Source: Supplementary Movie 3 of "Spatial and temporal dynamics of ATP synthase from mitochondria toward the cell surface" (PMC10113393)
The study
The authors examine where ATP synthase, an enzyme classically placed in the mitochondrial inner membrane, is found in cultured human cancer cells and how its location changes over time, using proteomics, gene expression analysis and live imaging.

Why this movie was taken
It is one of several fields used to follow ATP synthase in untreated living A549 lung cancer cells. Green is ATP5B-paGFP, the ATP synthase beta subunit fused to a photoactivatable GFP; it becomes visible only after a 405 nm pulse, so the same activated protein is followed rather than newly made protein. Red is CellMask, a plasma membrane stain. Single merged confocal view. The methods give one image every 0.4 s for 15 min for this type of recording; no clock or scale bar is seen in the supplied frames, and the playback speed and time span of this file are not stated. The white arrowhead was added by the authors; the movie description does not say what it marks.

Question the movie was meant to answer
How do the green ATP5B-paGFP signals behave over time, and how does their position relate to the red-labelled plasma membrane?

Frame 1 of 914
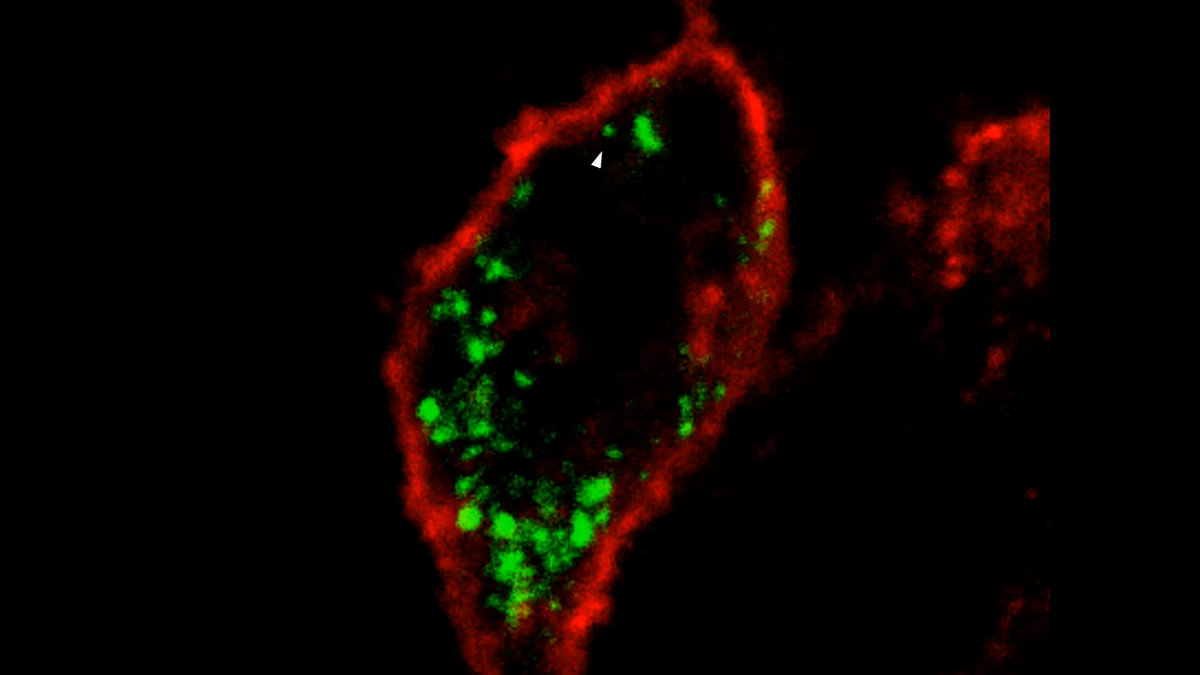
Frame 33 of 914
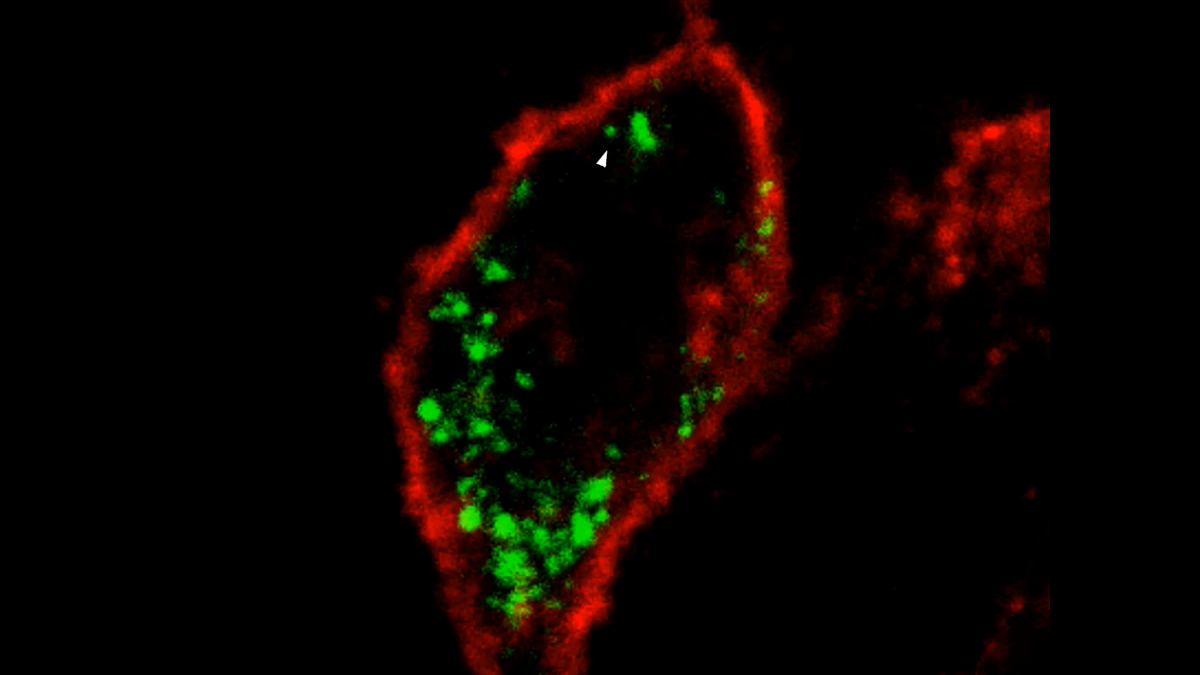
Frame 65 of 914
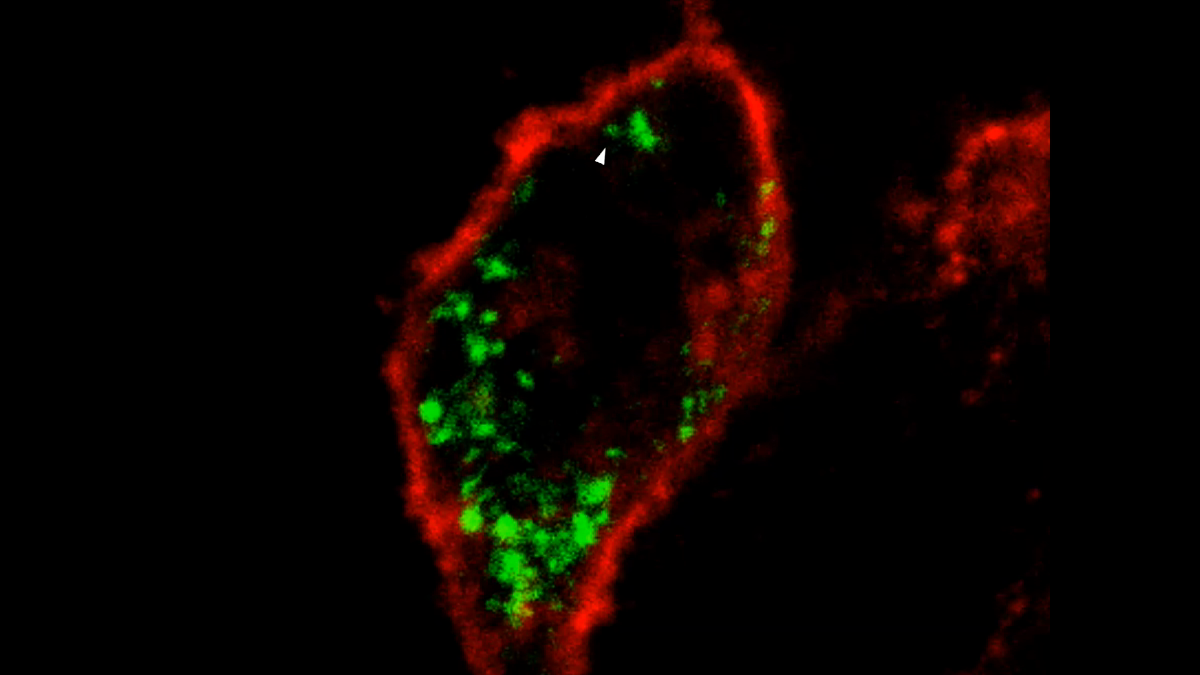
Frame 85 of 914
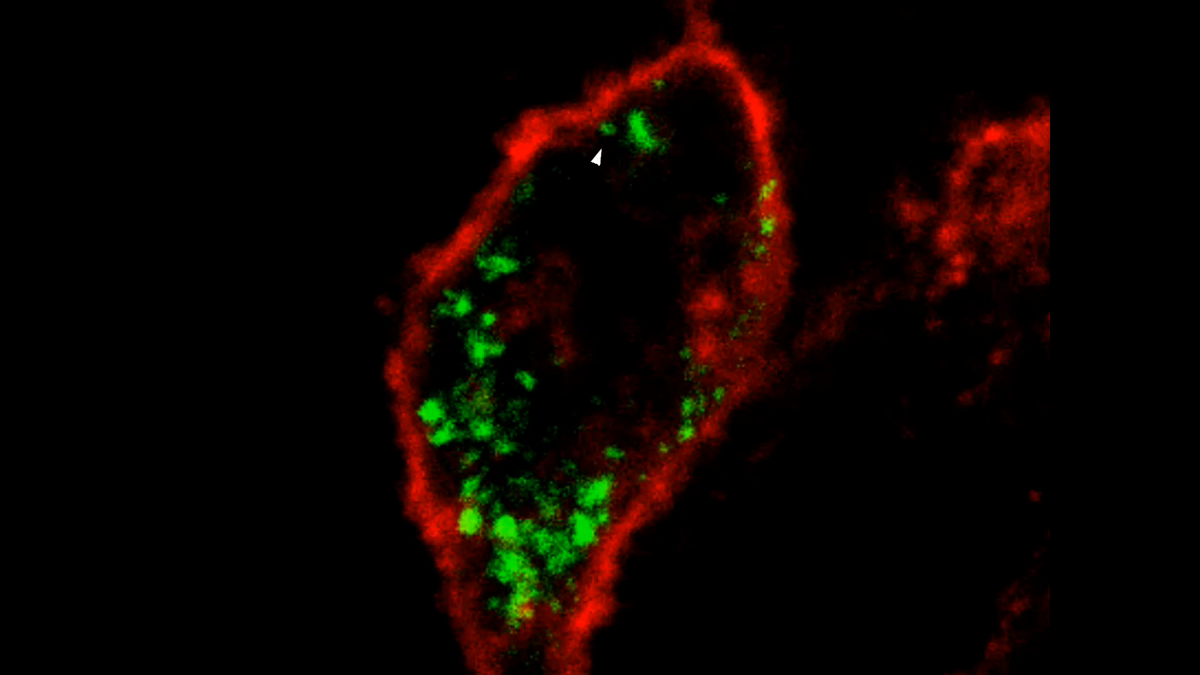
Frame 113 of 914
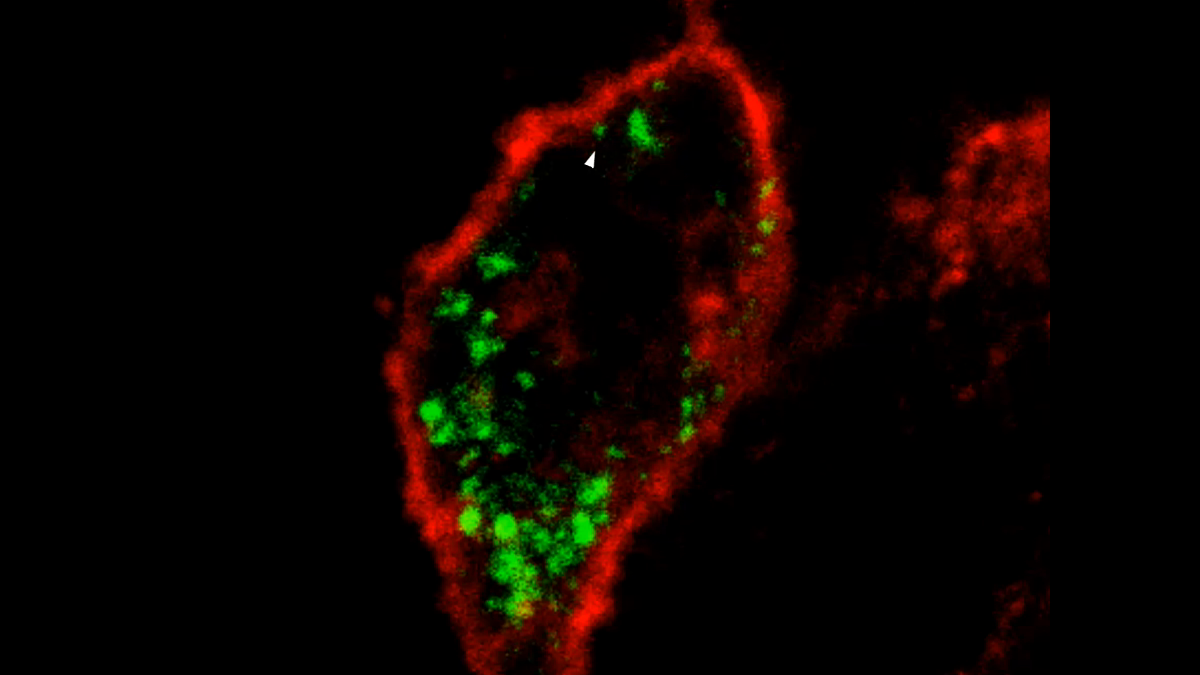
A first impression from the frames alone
A few deep ATP5B bodies stay with internal CellMask through the movie and come to look mixed. Seen: a weak ATP5B spot deep in the cell, away from the surface, sits on a CellMask-positive patch in frame 1. It is still there in late frames (about 730-913), where it looks more clearly double-positive. A larger body at the inner edge of the crowded flank gains a double-positive core, and a compact double-positive spot appears at the tapering end by about frame 131 and persists. Most neighbouring ATP5B bodies stay single-positive, although internal stain rises around them too. Inference: these few could be mitochondria held against endosomes or lysosomes, mitochondria-derived vesicles, or ATP5B inside endolysosomes. That would be an internal meeting point with plasma-membrane-derived compartments, separate from the surface route the movie was made to show. Rising stain alone would also raise overlap, so selectivity is the key point.

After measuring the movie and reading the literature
ATP synthase spots overlapping internalised membrane dye
Two mitochondrial clusters in one cell overlap lasting pockets of internal membrane dye, but in that cell such overlaps are no more common than expected by chance, so they do not establish a special meeting point.

The tests that would settle cause (z-stacks, a lysosomal or endosomal marker, endocytosis block) cannot be run from this file. One cell is counted here, and nothing below extends beyond it unless another movie is named.

CellMask is a surface stain that cells gradually take inside; ATP5B-paGFP is overwhelmingly mitochondrial in this paper (about 98% MitoTracker overlap). Two of the three sites named by the first reader are lasting overlaps. At the flank, red rises from 25 to 164 with ATP5B present in 55 of 55 distinct images; in the tapering end, red rises from 121 to 240 with ATP5B in 98%. Both are there from the first image. The third, deep, spot sits at the 71st-85th percentile of red in its own ring, so it is not a hotspot.

The overlaps are not bleed-through in this movie: bright ATP5B bodies nearby carry almost no red, and red-only blobs almost no green.

Selective association is not supported. Among mitochondria, 4/10, 5/14, 5/13 and 6/21 red blobs are ATP5B-positive, against 3.6, 4.4, 4.9 and 6.8 after displacement; a stricter repeat found no excess at any of 10 images and 3 thresholds. Six ATP5B-positive blobs gained no significantly more dye than 25 negative ones (98.0 v 79.2, p=0.31). Interior dye meanwhile rises about fivefold in a fixed central box. The method finds the true partner: 41 of 48 ATP5B blobs lie on MitoTracker in Movie 5, against 19.1 displaced.

Several results go against chance. The flank overlap outlasts 95% of displaced paths and its contrast gain is the largest of 31 blobs, although the site was picked by eye; the tail is unremarkable (P=0.15). Movie 4 has a lasting red core in a green cluster, though its overall counts are not raised. Movie 5 shows excess overlap for the faintest CellMask blobs in 5 of 6 frames, not for brighter ones. It appears equally in green and MitoTracker, so crosstalk and real proximity are both possible.

I therefore put chance overlap at about 65% and ordinary mitochondrion-endolysosome contact at about 28%. Such contacts are known, including lasting ones. ATP5B inside endolysosomes has no positive support.

A practical point, inferred: the paper's colocalisation coefficient counts ATP5B area overlapping CellMask (Fig. 5g-h, Supplementary Fig. 6g-h), so internal overlap could inflate a value read as surface arrival unless it was excluded.

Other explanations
1. Ordinary mitochondrion-endosome/lysosome contact at the flank and possibly tail bodies, about 28%. For: 55/55 and 98% of images, flank contrast gain top of 31, Movie 4 pair, Movie 5 faint-blob excess. Against: tail persistence P=0.15, a red blob at (499,532) is equally persistent with displaced P=0.48, nearby organelles share the cell's drift, no excess frequency in this cell; resolution cannot show contact.
2. ATP5B inside endolysosomes (vesicles, mitophagy), about 3%. Against: large bodies inside the cluster, green does not dim, red already there at image 0; no lysosomal marker.
3. Bleed-through or saturation alone, about 2% for Movie 3: bright green bodies lack red and red-only blobs lack green. Saturation does make late frames look more mixed. In Movie 5, the faint excess is equal in the green and MitoTracker channels, which fits either crosstalk or true proximity to mitochondria.
4. Focus drift, about 2% as sole cause: corrected green rises about 40% and was not separately controlled, so it may contribute.

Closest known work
Nearest opened: PMC8076251 (passages): about 30% of NPC2-labelled endo-lysosomes contact mitochondria in fibroblasts, transiently or for tens of seconds. Same: endocytic compartments lying beside mitochondria live. Differs: specific marker, 3D distances, thousands of objects, interaction inferred beyond random. Left as new: at most ATP5B as the mitochondrial label, CellMask as the endocytic one, and a few minutes' persistence at two sites; no new principle.
PMC10157309 (opened in passages): ATP synthase in isolated yeast mitochondria-derived vesicles of about 100 nm; differs in organism and object.
Not opened (abstracts): PMC8429648, PMC7985376, PMC9437119, mitochondria-lysosome contacts or tethering; PMC10272197, ectopic ATP synthase and extracellular vesicles.
PMC10113393 (source, opened): surface route.

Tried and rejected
Bleed-through as cause (rejected for Movie 3). Tail onset at frame 131 (rejected). Deep spot as a red hotspot (rejected; the first red-peak track gave almost no green, re-tracked in green). Enrichment by correlation and counting: none in Movies 1, 3, 4; Movie 5 faint-blob excess kept as adverse evidence. Gain by ATP5B status: not significant. My first report stressed the falling inside/ring ratio; the absolute contrast gain points the other way at the flank, so that argument is withdrawn as proof. White-arrowhead pixels gave false double-positives in a check. The offset measure in a check is confounded by neighbouring bodies.

